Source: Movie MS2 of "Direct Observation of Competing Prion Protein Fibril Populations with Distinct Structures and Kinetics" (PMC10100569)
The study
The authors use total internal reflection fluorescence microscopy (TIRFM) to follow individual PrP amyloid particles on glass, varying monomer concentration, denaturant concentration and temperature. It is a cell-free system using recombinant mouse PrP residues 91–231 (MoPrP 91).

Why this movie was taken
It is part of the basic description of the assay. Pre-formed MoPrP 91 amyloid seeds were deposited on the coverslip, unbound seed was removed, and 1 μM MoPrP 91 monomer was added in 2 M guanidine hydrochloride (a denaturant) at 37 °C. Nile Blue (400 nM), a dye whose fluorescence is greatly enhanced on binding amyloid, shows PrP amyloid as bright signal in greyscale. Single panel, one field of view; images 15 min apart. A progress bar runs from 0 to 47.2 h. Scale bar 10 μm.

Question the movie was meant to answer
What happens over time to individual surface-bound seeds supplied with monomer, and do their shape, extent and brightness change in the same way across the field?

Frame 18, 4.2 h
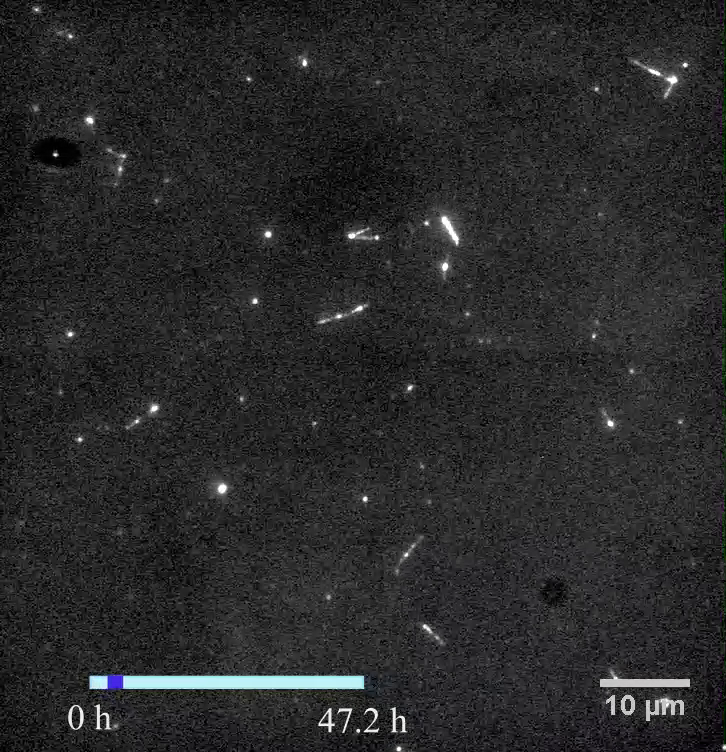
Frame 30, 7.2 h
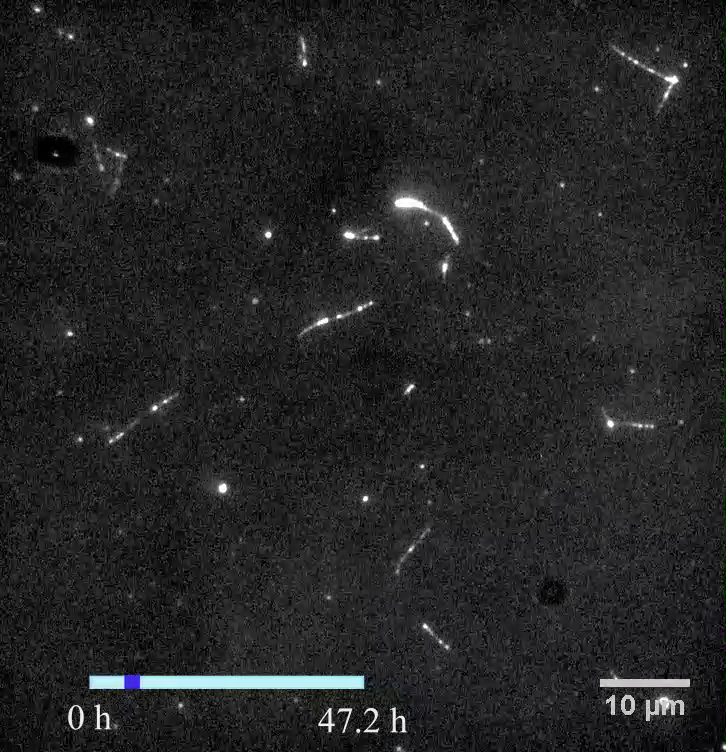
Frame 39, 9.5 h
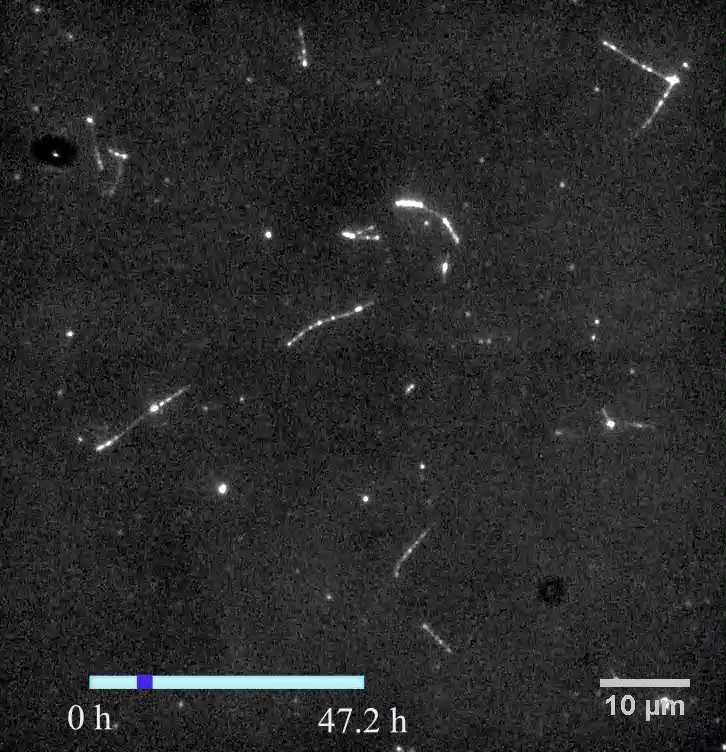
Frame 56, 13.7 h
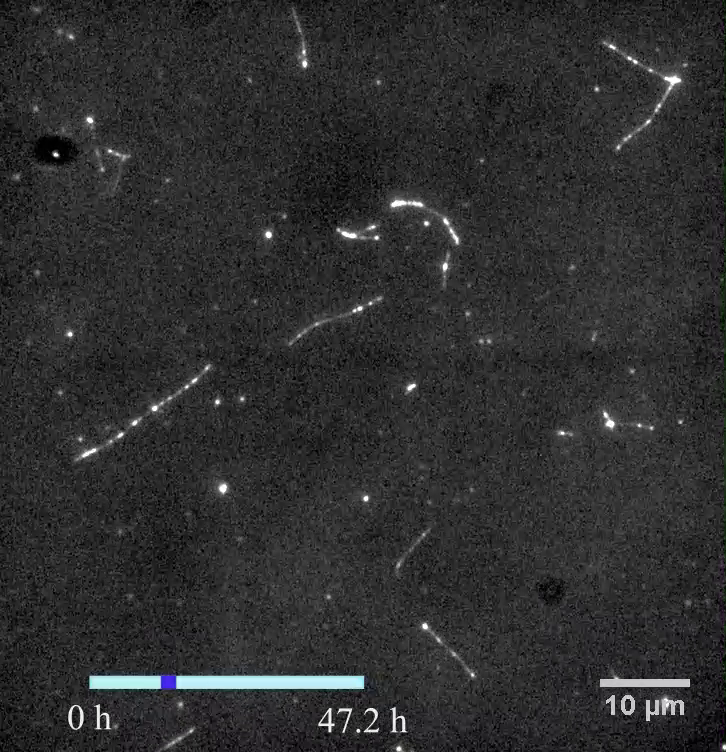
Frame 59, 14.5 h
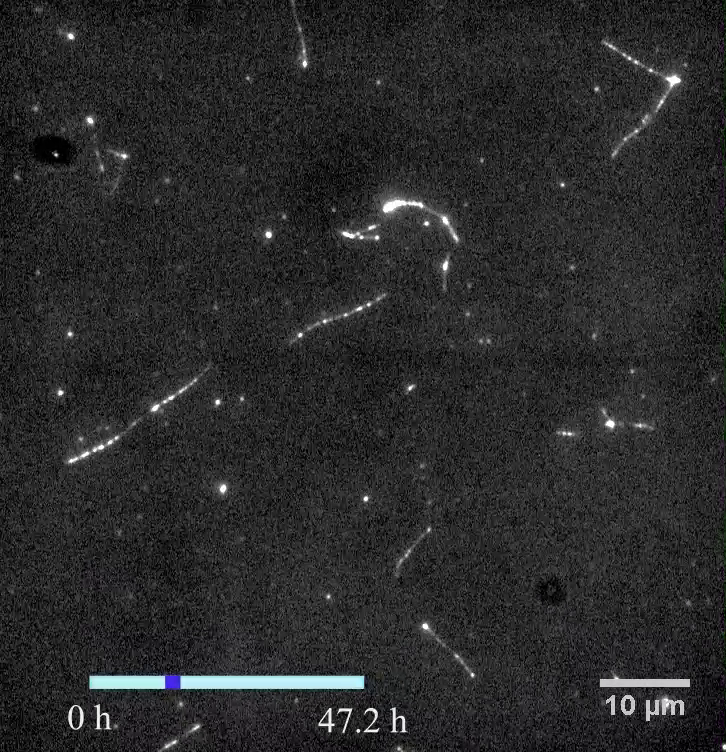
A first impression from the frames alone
The bundle advances by leapfrogging: a bright end appears micrometres ahead, joined by a dim link. Seen: about 3 h a full-length bright rod appears. By 5.2 h a separate bright spot lies about 3 µm beyond it, and a dimmer stretch later joins them. At 21.5 h a bright tip again appears about 4 µm ahead in one image, linked to the old head by a thin dim stretch. Smaller jumps occur near 15 and 28 h. The opposite end never extends. Thin fibrils nearby advance in small steps at roughly 1 µm/h. Inference: the tip probably grows in solution as an arch and touches down at intervals, so the glass records footprints of three-dimensional growth. Landing of preformed bundles end to end would have to repeat at the same tip.

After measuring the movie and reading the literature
Bright prion fibre probably grows off the glass
A bright prion-protein fibre jumps forward by 1.4 to 4.2 µm and leaves dim gaps, most likely because its free end grows in the liquid above the glass, where this microscope hardly sees it, and touches down now and then; height was not measured, and the authors already allow for this in their methods.

No height or epifluorescence channel exists, so growth above the glass cannot be tested directly here. The indirect test, blur at a landing site before the jump, was positive at 1 of 5 sites.

What is seen is solid. In the main movie one bright bundle makes five forward jumps between consecutive 15-min images, of 2.3, 3.1, 1.4, 4.2 and 1.4 µm (frames 13, 22, 29, 87, 113), plus one advance, retreat and advance at frames 59-61. In the two events with a detached tip, a dim link is present from the same frame. The tail does not extend. One thin fibril used as control has a smoothed front that never steps more than 8 px, though its raw front flickers. Drift and frame-wide changes are excluded. The display is clipped.

MS1 repeats it in two fibrils with four jumps, one of them labelled H, helical, by the authors.

The proposed cause is growth in solution with intermittent touchdown. The best support comes from reversals. Tips vanish and return in 2 of 3 fibrils: the main tip retreats at frame 60, and the MS1 H tip is dark at frames 164-171 and back at 172. Links switch brightness both ways in 2 of 3: the main link is saturated at frames 105-107 and 116-122 and dim between and after; the H link drops out at frames 88-89 and is back at 90. TIRF reaches only about 200 nm, so a small change of height would do this. Landing rods, bursts on the glass or type switching do not explain such switching.

Several measurements do not help. Four main landing sites showed no prior blur. One link dropped exactly as a new tip lit (MS1 H, frame 118), but in two other landings the link brightened, so I claim no seesaw rule. Stall-then-jump intervals give 1.4, 0.8, 0.5, 0.8 and 0.2 µm/h, of which 2 of 5 match the thin fibril's 0.84, so steady hidden growth is a possibility only. After frame 113 the main tip gains nothing for 19 h. 'Arch' goes beyond the data.

The authors anticipated this. Their supplement excludes fibrils whose ends wobble into solution or that grow abruptly by more than 990 nm, because they may have grown in solution and been deposited; all five clean jumps exceed that. The text says helical fibrils detach. Figs 1-4 and S2 do not plot the jumps; Figs 5-7 were not opened as images. Abstract-level searches found nothing closer. The finding is real for three fibrils in two movies, and largely explained by its source.

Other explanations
1. Preformed rods landing end to end (0.08). For: stretches appear whole between frames, and 4 of 5 sites showed no blur first. Against: all 5 main jumps are at one end and continuous with the old head, and tips retreat or blink in 2 of 3 fibrils.

2. Real fast bursts along the glass (0.05). For: 15-min sampling cannot exclude speed. Against: 4.2 µm in 15 min is about 280 nm/min, against about 22 nm/min at most in Fig. 2C; links would not switch.

3. Type switch, dye or bleaching patchiness on a surface-bound fibre (0.05). For: switching is reported (Fig. 4E-F) and segments do fade over hours. Against: links switch both ways within a few frames in 2 of 3 fibrils.

4. Drift, display or splice artefact (0.02): neighbours and registration stable.

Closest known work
Nearest: PMC10100569 (source, opened). Same: abrupt growth over 990 nm is attributed to possible growth in solution and deposition, ends wobble into solution, helical fibrils detach. Left as new: only the description of these events (5 jumps, reversible links, a retreat, a blinking tip).

PMC12912973 (opened): HS-AFM of hydrophobin RolA shows grow/pause elongation with mean steps of 22-36 nm; far smaller, and attributed to switching end states.

PMC4285862 (opened): TIRF guide; field within about 200 nm, exponential decay. Optics only.

PMC10323017 (search result only, not opened): bulk alpha-synuclein elongation, stop-and-go excluded.

Eight title/abstract searches found no leapfrogging amyloid tip.

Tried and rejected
Pre-landing blur in the main movie: absent at 4 of 4 readable sites; sites 29 and 59 already held bundle and could not be read. Drift and frame-wide brightness changes as causes: rejected. Second thin-fibril control: discarded, its path ran into the bundle. Main-tip blinking after frame 130: not used, the last spot fades around the threshold of 150. Continuous growth at one fixed rate: not supported across fibrils (2 of 5 intervals). Contacts passing along the fibre as a rule: dropped, seen once. Helical shape of the main bundle: unresolved, likeness to H only. Corrected from my first report: MS1 H link dropout is frames 88-89 and its far-tip blink is frames 164-171.

